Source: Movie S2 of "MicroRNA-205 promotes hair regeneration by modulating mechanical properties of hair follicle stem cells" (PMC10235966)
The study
The authors use intravital two-photon imaging of anaesthetised mice, stiffness measurements and staining to compare two parts of the hair follicle stem cell compartment, the bulge and the hair germ (HG, below the bulge), at different hair-cycle stages. They also test the effect of inducing a microRNA, miR-205.

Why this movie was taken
It is part of the basic description of follicles in telogen (the resting stage), with no miR-205 induction. One follicle is shown in a Krt14-H2b-GFP mouse; H2b-GFP labels the nuclei of all epithelial cells (shown in grey/white). The methods describe imaging ear skin. It is a single-panel 3D rendering inside a wireframe box. Green arrowheads, added by the authors, mark the bottom of the HG. The printed clock runs from 0 to 6 h; the text gives one time point every 6 min. About 61 of the 72 frames are distinct, so some are repeats. Scale bar 20 µm.

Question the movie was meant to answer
Over several hours in telogen, do the size, shape or cell positions of the hair germ and the bulge change or stay the same, and if they change, how?

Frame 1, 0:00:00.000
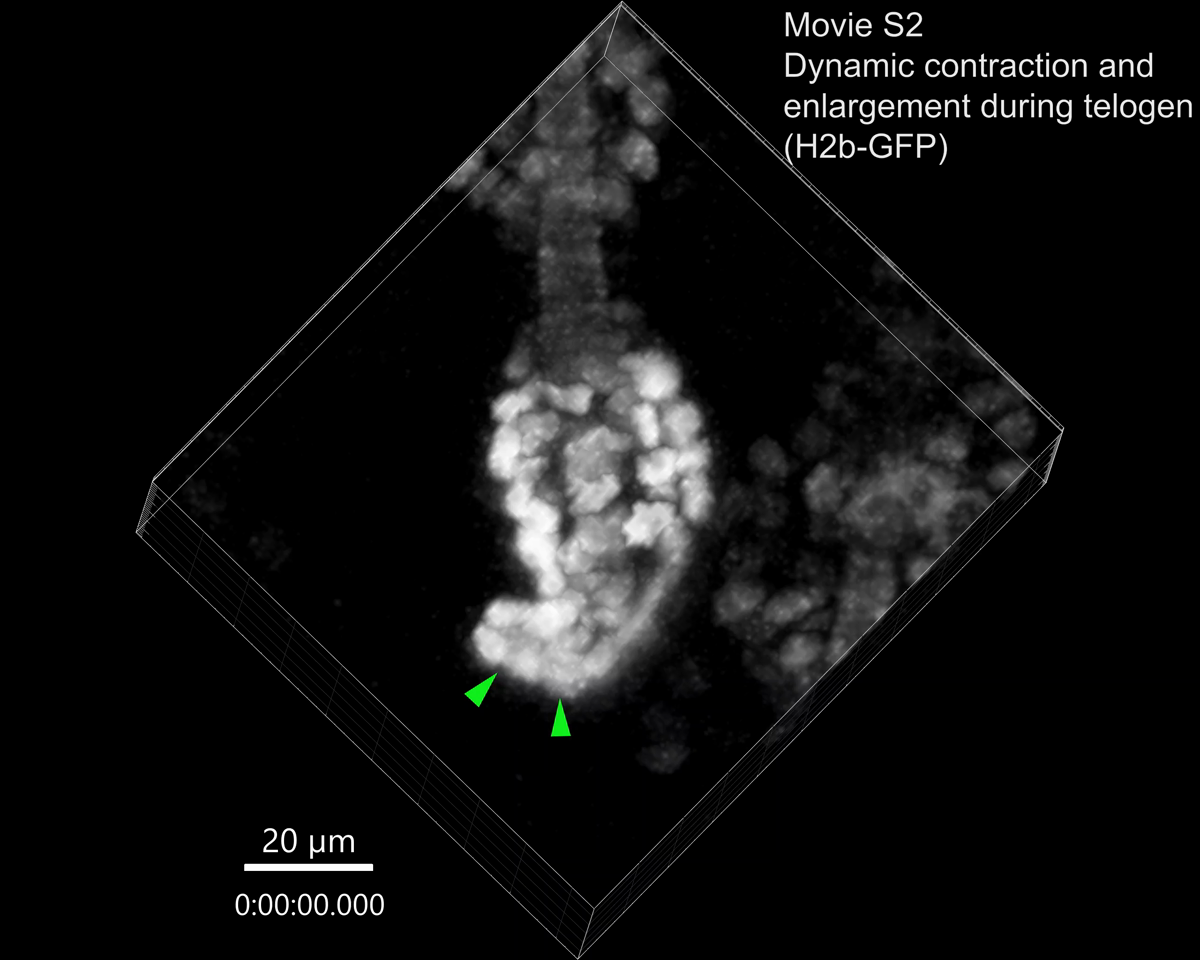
The follicle is in telogen, the resting stage, with its stem cells held in two joined compartments. The bulge is a sleeve of epithelial stem cells around the resting club hair. The hair germ (HG) is a small cluster of primed progenitors beneath it. In other work, the HG directly adjoins the dermal papilla and is activated before the bulge when Wnt activators and BMP inhibitors start a new growth phase (PMC7027765). The papilla is mesenchymal and does not express Krt14-H2b-GFP, so it would be invisible here, probably just beyond the arrowheads.

Brightly labelled bulge nuclei form a rounded shell about 34 µm across, enclosing dimmer nuclei and dark, nucleus-free spaces. Below a narrowing on one side, HG nuclei pack into a compact cap that bulges sideways. Above the bulge rises a dim, straight, faintly banded column about 10 µm wide with few resolvable nuclei; it is probably the hair shaft itself, glowing by autofluorescence, and the dim nuclei of the upper follicle surround it higher up. Brightness differences could reflect promoter activity, chromatin density or depth, so they do not by themselves rank stem cell activity. I see no clear mitotic figures, which fits quiescence, though one time point cannot establish it.

The experiment asks whether a tissue that is resting in its cell cycle is also mechanically still. Because the label marks nuclei, changes in HG outline or nuclear spacing will report deformation or rearrangement, but not its force source.

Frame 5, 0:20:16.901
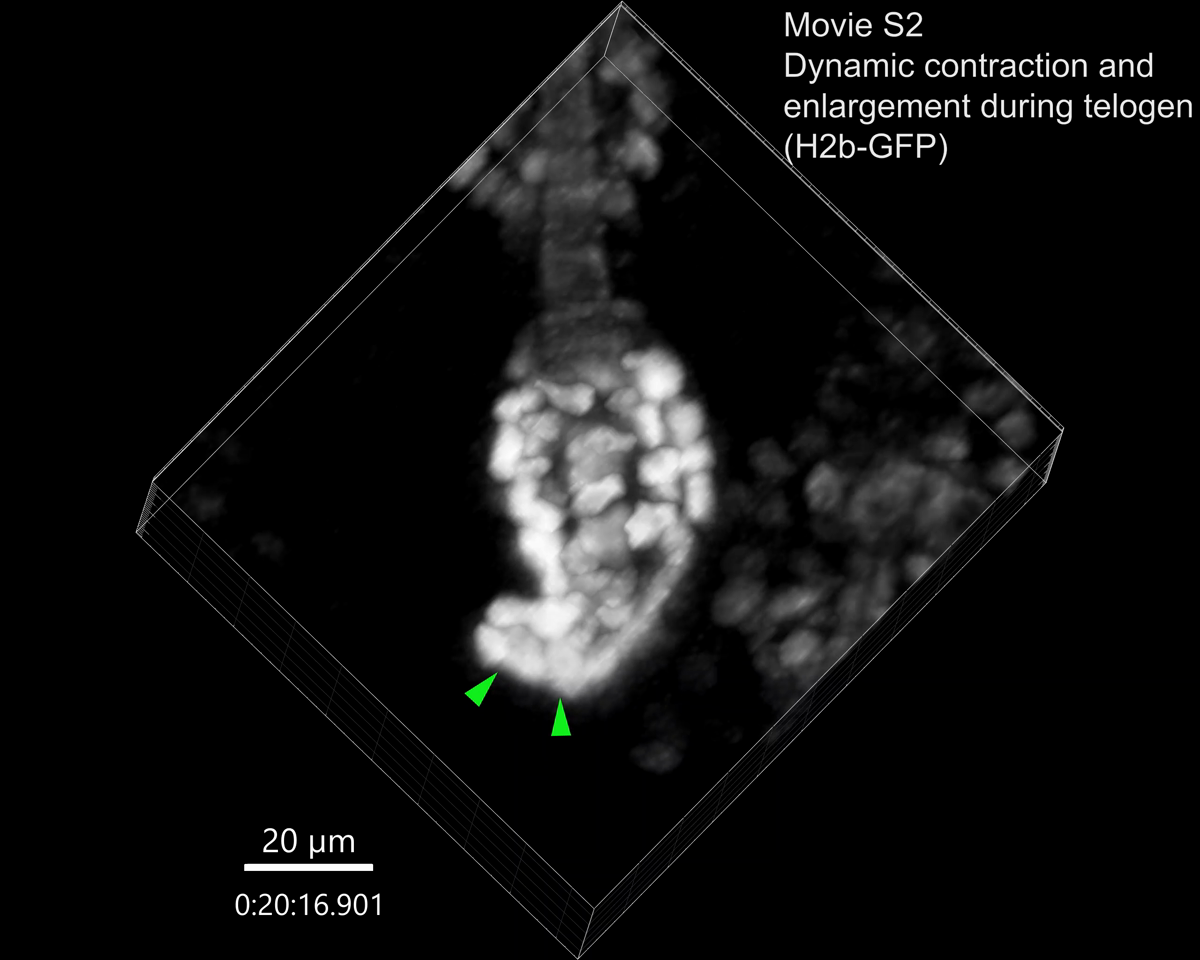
The bulge and hair germ hold their size and cell arrangement over these first 20 min. The same nuclei can be matched one by one around the bulge shell and keep their neighbours, and the lower edge of the HG stays at the arrowheads. So neither a net contraction nor an enlargement is resolved yet, and I see no division, nuclear loss or neighbour exchange. This fits cells held in place by their junctions and basement membrane, as known from other epithelia, but balanced forces would look equally still, so stillness does not mean absence of tension.

One lobed nucleus low in the bulge looks smoother, and the HG nuclei are brighter and harder to separate. Because the whole image loses its grain while the neighbouring follicle dims, a small change in focus or signal smoothing is likelier than chromatin remodelling or HG compaction. Any real HG deformation must therefore be slower or smaller than this interval can show.

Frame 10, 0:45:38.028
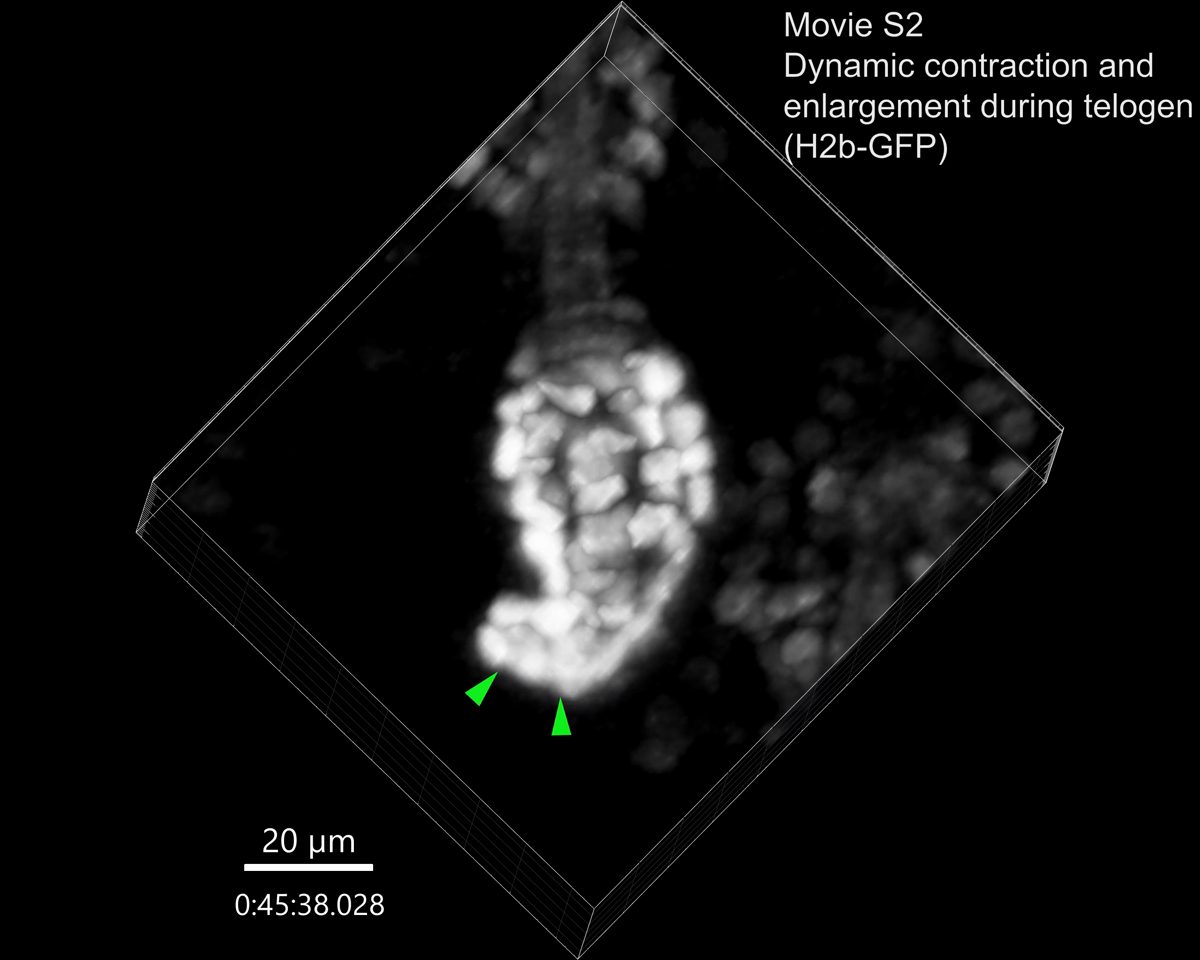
The bulge and hair germ are still holding their shape at 45 min. Individual bulge nuclei keep their neighbours and spacing, the HG cap keeps its sideways bulge, and its lower margin stays at the arrowheads to within about half a micrometre. Such small offsets are shared with the bulge, so they look more like slight whole-follicle drift than HG contraction. I see no mitotic figure, nuclear loss or cell exchange, consistent with resting progenitors.

The lobed low-bulge nucleus regains its rough outline when the image turns grainy at 25 min, then looks smooth again. A reversal that tracks image grain supports the earlier reading that its smoothing was not chromatin remodelling. The neighbouring follicle and upper follicle also blur, which probably reflects signal or focus rather than a change in their cells.

Telogen contractility, if present, is therefore either balanced by tissue resistance or slower or more intermittent than these 45 min reveal; nuclei alone cannot separate these.

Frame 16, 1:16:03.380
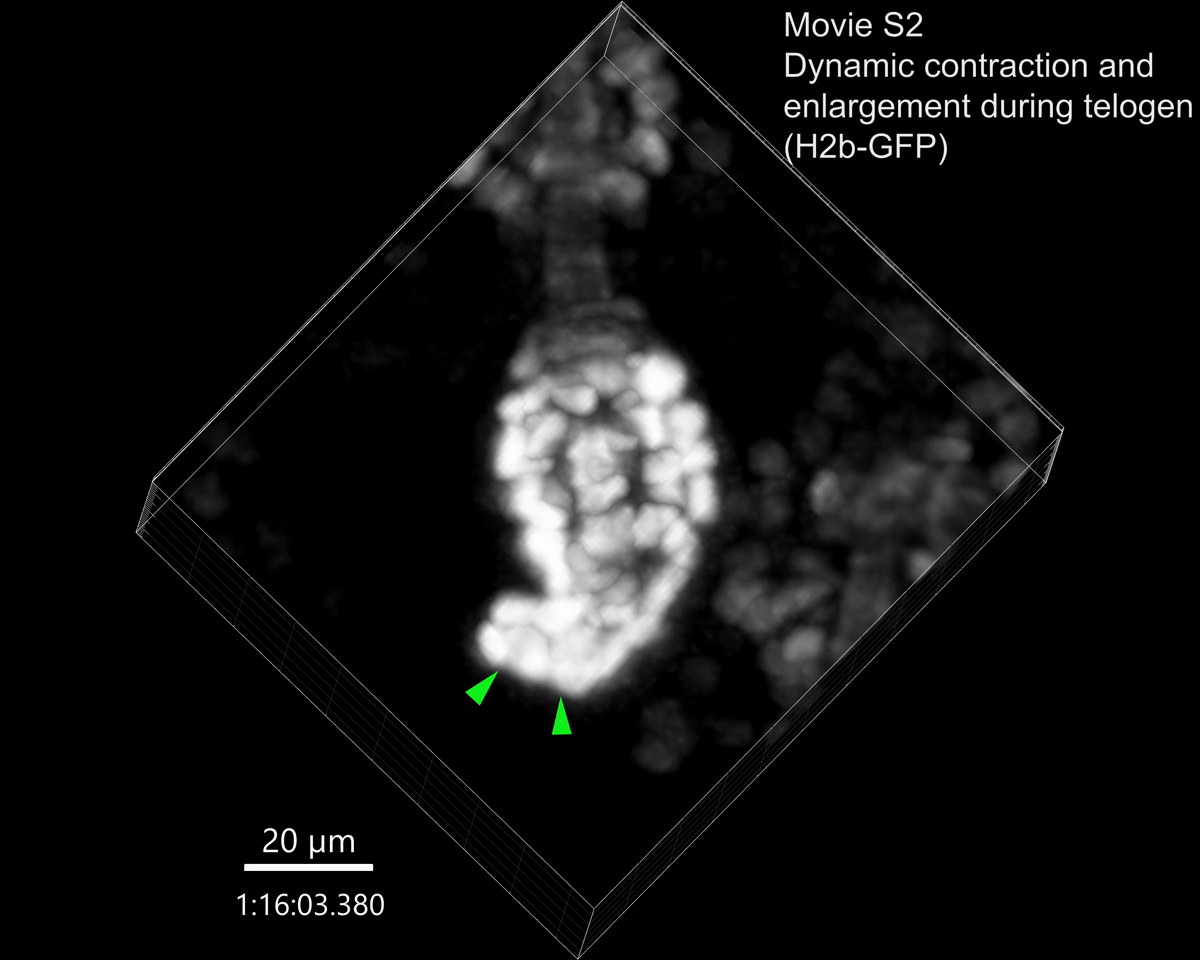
The bulge and hair germ (HG) remain in a near-steady mechanical state through 1 h 16 min, with no sustained contraction or enlargement above the roughly half-micrometre drift seen earlier. The HG keeps its sideways-bulging cap and its lower margin at the arrowheads. The bulge keeps its width and the order of nuclei around its wall, so I see no cell exchange.

Some low-bulge nuclei, including the lobed one, change apparent outline after about 56 min and look more subdivided at the end. Nuclei of the neighbouring follicle change appearance too, so a small shift in depth or resolution is likelier than local squeezing or division.

I see no condensed or separating chromosomes. Mitosis in mammalian epithelia typically lasts tens of minutes, so the absence of divisions across closely spaced time points strengthens the case for quiescence in the resolvable nuclei, though crowded HG cells remain harder to judge. Any telogen contractility has yet to produce a net shape change here.

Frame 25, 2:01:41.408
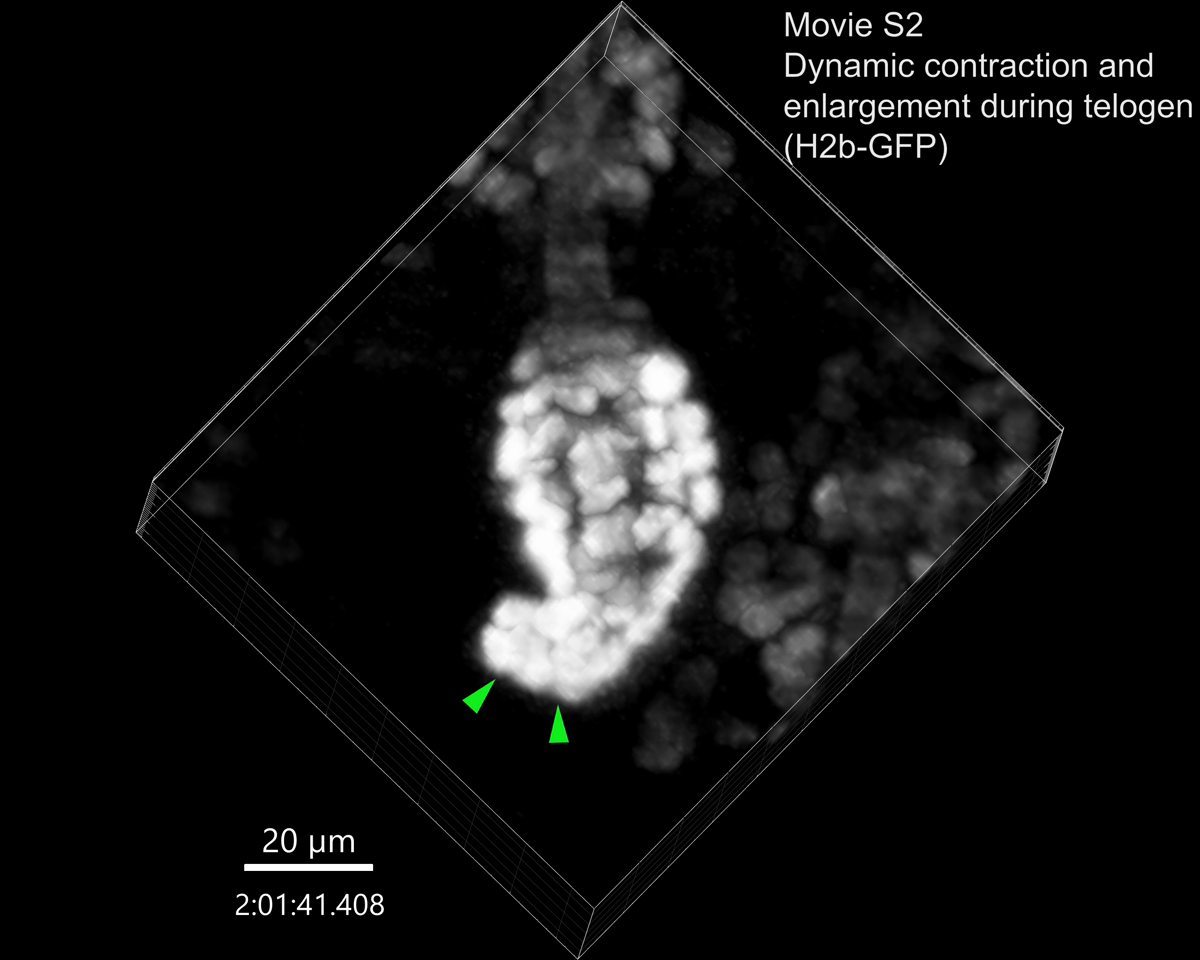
The hair germ (HG) is now extending away from the bulge, which itself stays almost fixed. Measured against the bulge, it moves down by about 1 µm in this interval, nearly all of it after about 1 h 36 min and fastest between 1 h 41 min and 2 h. The lower HG moves several times farther than the cells next to the bulge, so the HG is being stretched along the follicle axis rather than carried down as a block. Its underside advances along most of its length, and its projected area grows by roughly a tenth.

At about 1 h 52 min the bulge, upper follicle and neighbouring follicle all jolt together by a third to half a micrometre and return within 5 min. That is whole-tissue movement; the HG had begun to extend just before it and keeps its new position afterward, so the jolt does not explain the extension. The HG could still be swinging slightly in depth about the narrowing above it.

I see no mitotic figures, so this modest enlargement probably comes from HG cells changing shape, spacing or volume rather than dividing. Relaxed actomyosin tension within the HG would let it bulge outward; a pull or yielding by the unlabelled papilla or surrounding dermal sheath could do the same, and nuclei cannot distinguish these. A non-dividing HG can therefore still deform while the bulge holds its shape.

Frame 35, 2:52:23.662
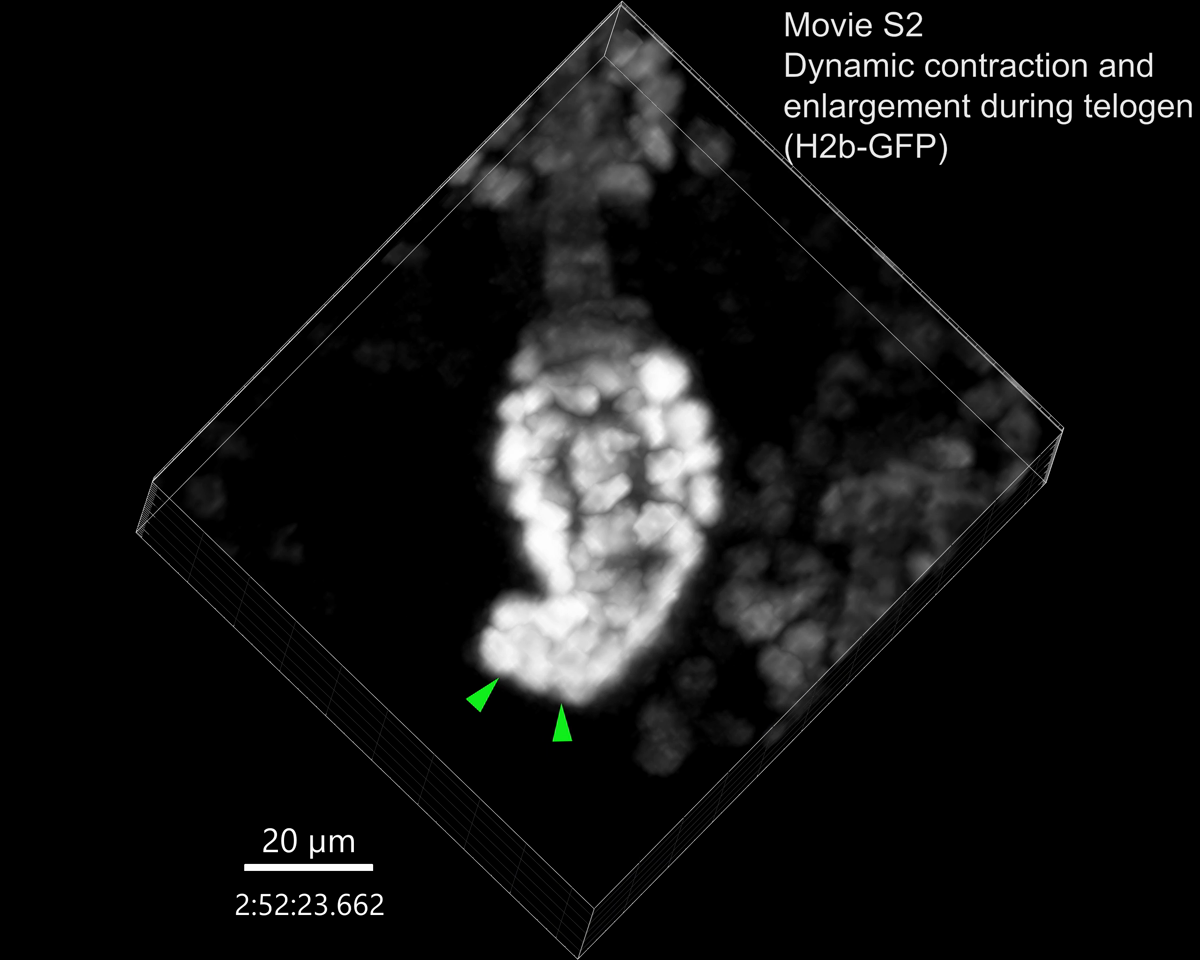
The hair germ (HG) completes its extension and then begins to turn back, while the bulge above it stays nearly fixed. It moves out by another 0.4 µm to a maximum at about 2 h 22 min to 2 h 32 min, roughly 1.4 µm below its position at 1 h 16 min, and then draws in by about 0.2 µm by 2 h 52 min. The sideways bulge keeps its reach and the underside keeps its slope, so this is mainly lengthening along the follicle axis, slowing as it peaks, rather than a sideways shift of cells.

An outward movement that decelerates over tens of minutes fits a soft tissue reaching a limit, with basement membrane, papilla and surrounding dermis resisting further stretch. HG-cell actomyosin tension or a push from the unlabelled papilla or dermal sheath could start the return; the retreat is still small, so contraction is not yet secure. At this speed, about 1 to 2 µm per hour while extending, a heartbeat, breathing or a muscle twitch is an unlikely cause.

The bulge nuclei keep their order, so the bulge is probably stiffer or less loaded. I see no mitotic figures, so division need not be invoked. A bright nucleus in the neighbouring follicle fades midway, so a small change of depth may contribute.

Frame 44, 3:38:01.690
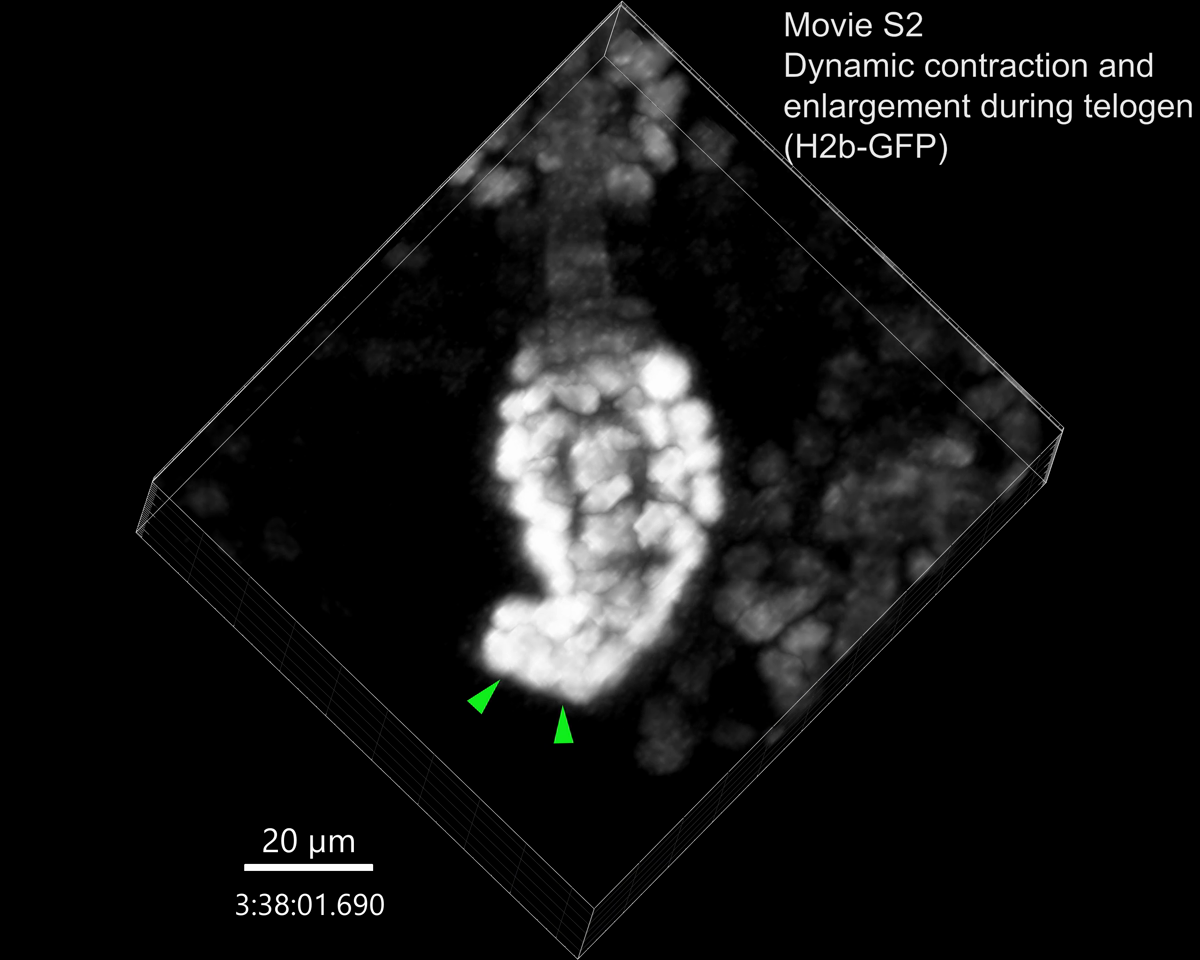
The hair germ (HG) is now contracting back toward the bulge, slowly and partially. From its maximum near 2 h 30 min it retreats by about 0.5 µm, reaching its innermost position at about 3 h 23 min, and by 3 h 38 min it has just started outward again. The bulge scarcely moves and its nuclei keep their order, so this is not follicle drift. The cells nearest the bulge also stay put while the lower HG shortens, so the earlier stretch is being partly taken back.

The retreat is uneven. The underside beneath the sideways bulge withdraws by 0.5 to almost 1 µm, while the opposite flank does not withdraw, which leaves the underside more oblique and the tip off-centre. Tension concentrated in cells on one side, or uneven support from the unlabelled papilla and dermis, could produce this. The sideways bulge itself keeps its reach.

Reversal without cell loss or mitosis suggests that a good part of the deformation is elastic or actively regulated rather than growth. HG actomyosin is a plausible source of the inward pull, but elastic recoil of the basement membrane or dermis would look the same, and nuclei do not report force. Nuclei in the neighbouring follicle change in clarity meanwhile, so a small swing of the HG in depth may add to the apparent shortening.

